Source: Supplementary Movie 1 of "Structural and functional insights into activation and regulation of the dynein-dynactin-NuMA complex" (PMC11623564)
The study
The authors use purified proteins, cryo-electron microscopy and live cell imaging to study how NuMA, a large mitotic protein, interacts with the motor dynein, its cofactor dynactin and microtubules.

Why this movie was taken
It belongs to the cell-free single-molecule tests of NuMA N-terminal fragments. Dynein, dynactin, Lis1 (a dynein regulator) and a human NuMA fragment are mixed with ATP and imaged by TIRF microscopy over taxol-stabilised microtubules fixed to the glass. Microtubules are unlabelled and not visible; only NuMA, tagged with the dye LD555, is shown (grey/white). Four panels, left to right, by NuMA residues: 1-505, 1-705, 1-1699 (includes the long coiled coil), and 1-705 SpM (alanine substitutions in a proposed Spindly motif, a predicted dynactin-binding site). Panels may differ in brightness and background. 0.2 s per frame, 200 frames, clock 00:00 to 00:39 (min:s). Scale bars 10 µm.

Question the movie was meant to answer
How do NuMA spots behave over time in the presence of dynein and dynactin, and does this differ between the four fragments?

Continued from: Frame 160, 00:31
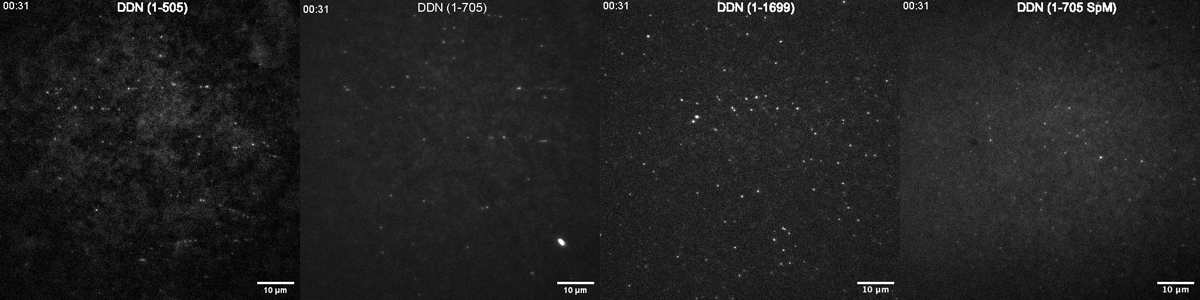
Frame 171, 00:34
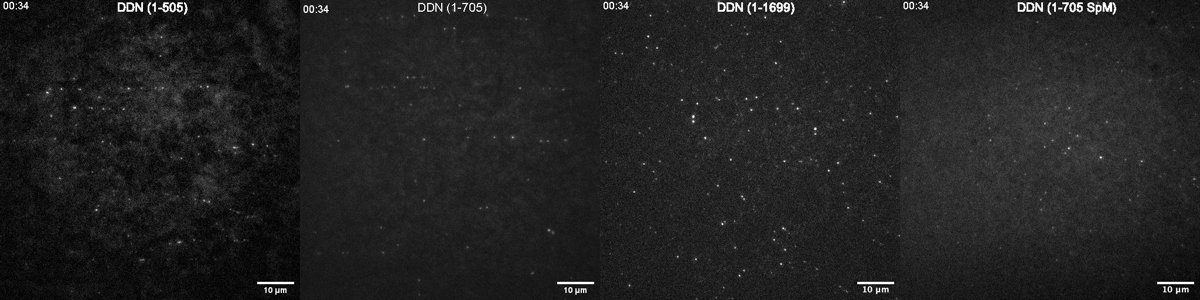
NuMA 1-505 keeps walking between complexes that act as fixed landmarks. On the most crowded filament, one complex about 3 µm ahead of the stationary bright one creeps at roughly 0.3-0.4 µm/s. Behind the bright one, another advances at 1-2 µm/s. Farther back, a trailing complex covers about 3 µm at 1.7 µm/s and closes on a stationary neighbour, and two spots become one.

At the front, two complexes hold the same spacing, about 1.8 µm, throughout, so these two are probably anchored or inactive. The brief file of three has not grown into a queue.

On the neighbouring filament, three complexes stay fixed. One walks in from behind, covering nearly 5 µm in 2.2 s, and brightens the rear fixed one as it arrives. The leading spot shifts about 1 µm.

On a separate NuMA 1-705 filament, one complex runs up to 7 µm at about 2.5 µm/s and another creeps at 1 µm/s, while the long row dims and partly returns; the aggregate leaves. NuMA 1-1699 rearranges locally, with one or two complexes moving along lines at 1-1.5 µm/s. The Spindly-motif mutant's brightest spot stays put.

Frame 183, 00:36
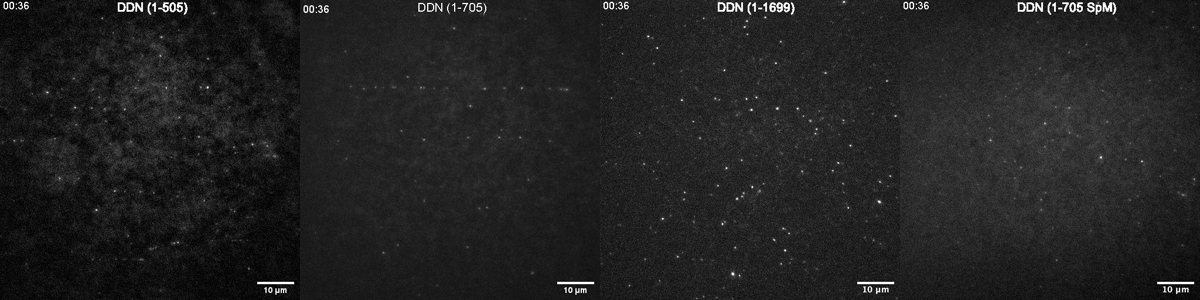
NuMA 1-505 complexes again show fast and slow transport side by side. On the most crowded filament, one complex covers about 3.6 µm in 1.2 s (near 3.2 µm/s) and is lost as it nears the stationary front pair. This looks like arrival at an obstacle, although detachment is possible. Behind it, another creeps about 1 µm in 2.4 s, or 0.4-0.5 µm/s.

The stationary bright complex is finally lost. It elongates just before disappearing, as a walker arriving at about 1.9 µm/s meets it. Detachment or bleaching is likeliest, since no equally bright spot emerges ahead, but a fainter complex does leave that point and walks on at about 1.5 µm/s, probably the arrival passing through.

On the neighbouring filament, three complexes stay fixed while faint spots come and go between them. On another, the leading complex hesitates and then pulls 1-2 µm clear of its static neighbours before being lost.

One long NuMA 1-705 row becomes clear again, with a complex covering about 5 µm at 3 µm/s through slower ones. The bright 1-1699 pair vanishes and other spots appear abruptly, while a few 1-1699 complexes move along lines. The Spindly-motif mutant's brightest spot stays put.

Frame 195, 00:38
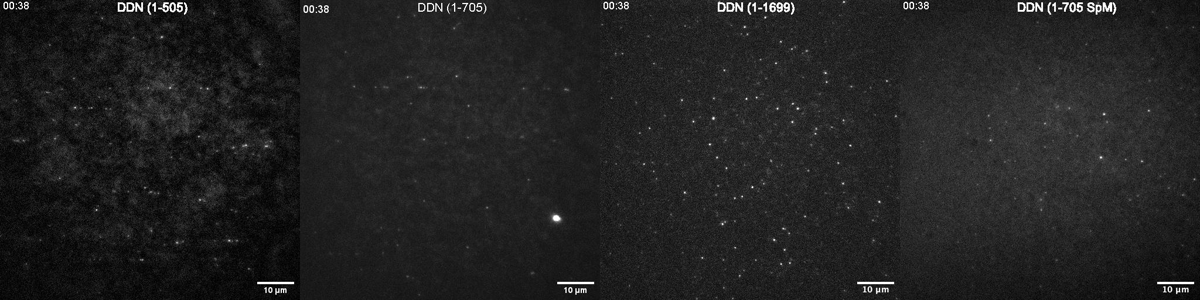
NuMA 1-505 complexes now walk at intermediate, steady speeds, so the fast and slow complexes I described are better read as parts of a broad spread. At the rear of the most crowded filament, one complex advances in near-even increments, covering about 4.5 µm in 2.2 s (near 2 µm/s), until it reaches a fixed position, where only a faint spot remains. Farther ahead, another creeps 1 µm in 2.4 s, and the front pair keeps its spacing while its leading member dims, by bleaching or partial loss. On a separate filament, a leading complex covers about 2.7 µm in 1.2 s in the same direction. On a filament running the opposite way, a bright complex that had long stood still is joined by another and then moves nearly 2 µm before stopping, so long arrest can end.

On the neighbouring filament, the foremost complex disappears, by detachment or bleaching.

On the long NuMA 1-705 row, one complex runs about 7.5 µm at 3 µm/s and stops on reaching fixed complexes, while a clump brightens in place, probably aggregate. One or two 1-1699 complexes move slowly along lines. The Spindly-motif mutant shows no directed runs in these frames. Because 1-705 clearly walks, the mutant's near-absence of runs suggests that the motif supports productive binding to dynein-dynactin.

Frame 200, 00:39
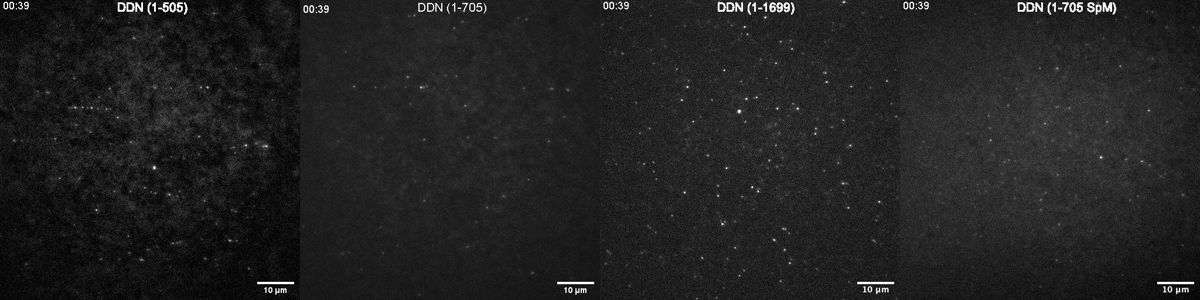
NuMA 1-505 keeps the same mixture of transport and arrest to the end of the movie. On the separate filament where a complex had just run, another pulls ahead in similar increments, covering about 3 µm in 1 s, while those at the rear stay put. That again suggests directed transport, though faster than usual for dynein.

On the neighbouring filament, about five spots become seven or eight. New ones appear between and behind complexes that barely shift, so landing or refocusing explains the filling better than walking. The most crowded filament's front pair holds its spacing, while the slow walker behind it dims in the final frame, by bleaching, detachment or defocus.

The NuMA 1-705 clump fades within two or three frames, so it was not settling permanently as I suggested. On a separate 1-705 filament a complex advances about 3 µm in the last second, and complexes are bunched at the far end of the long row, toward which its walkers run. A bright 1-1699 spot appears abruptly, and one complex still creeps along its line. The Spindly-motif mutant's brightest spot stays fixed and none runs, so 1-505 and 1-705 resemble each other and the mutant differs.

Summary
Dynein walks far along microtubules only when an adaptor couples it to dynactin; Lis1 helps open the inhibited motor. This assay asks which NuMA fragments can do that. NuMA 1-505 and NuMA 1-705 both form rows on the invisible microtubules and both walk from the first second. Counting one-way tracks of at least 3 µm, I find 59 for 1-505, 48 for 1-705, 21 for 1-1699 and 2 for the Spindly-motif mutant. These are minimum counts, because crossings split tracks. Most filaments carry traffic in only one direction, while different filaments run opposite ways, as expected of minus-end transport on randomly oriented microtubules. Long tracks show a broad range of speeds: some complexes crept at 0.3-0.5 µm/s (00:22-00:38), others moved at 1-2 µm/s, and the fastest reached about 4 µm/s over 20 µm or more (1-505 at 00:05-00:10 and 00:14-00:22; 1-705 at 00:14-00:21 was slightly slower, about 3.4 µm/s over 24 µm). Many complexes also paused or never moved, and some walkers stopped at the ends of their tracks. NuMA 1-1699 was mostly scattered and static, but some complexes ran 10 µm or more (00:13-00:17, 00:21-00:30). The mutant stayed sparse, with one clear fast run (00:19-00:22), one slower drift (00:26-00:30), and one spot that diffused along a line without net progress (from about 00:12 to 00:30).

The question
Largely yes. NuMA spots land, walk one way, pause, pass static neighbours and sometimes collect where tracks end. Fragments 1-505 and 1-705 do this often, 1-1699 less often, and the Spindly-motif mutant rarely. Test spots of matched contrast were recovered almost equally well in all four panels, so brightness and background alone are unlikely to hide that difference. Because 1-705 walks, the mutant is informative: its loss of rows and runs suggests that the motif helps NuMA enter an active dynein-dynactin complex. One field per fragment, with unknown microtubule number and no dynein-free or ATP-free control, cannot rank activity precisely or prove that dynein drives the movement.

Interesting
First, complexes on one microtubule differ about tenfold in speed, and a few change pace in mid-run. The fastest exceed the 1.9 µm/s average that another study measured with a NuMA N-terminal fragment at 30 °C (PMC11812572), even though their long, even tracks argue against diffusion or swapped identities. Recruitment of a second dynein speeds other adaptor complexes (PMC6056235) and could contribute here. I am confident of the spread; the absolute values depend on the printed clock and scale bar. Two-colour dynein labelling and a temperature series would test this.

Second, fast walkers merge with static complexes and come out ahead at nearly the same speed (00:17-00:20). This suggests passing on parallel protofilaments, rather than a jam. I am fairly sure of passing; two-dye NuMA mixtures would settle it.

Third, the Spindly-like motif has been placed at residues 492-513 (PMC12651242), so 1-505 should end inside it, yet 1-505 walks while the 1-705 mutant almost never does. Perhaps the part of the motif kept in 1-505 is enough, or the substitutions disturb more than this contact. I am unsure. Truncations just before and after the motif, with dynein and dynactin also labelled, would test this. The lower fraction of 1-1699 spots that walk could likewise reflect masking by the long coiled coil or sticking to glass.

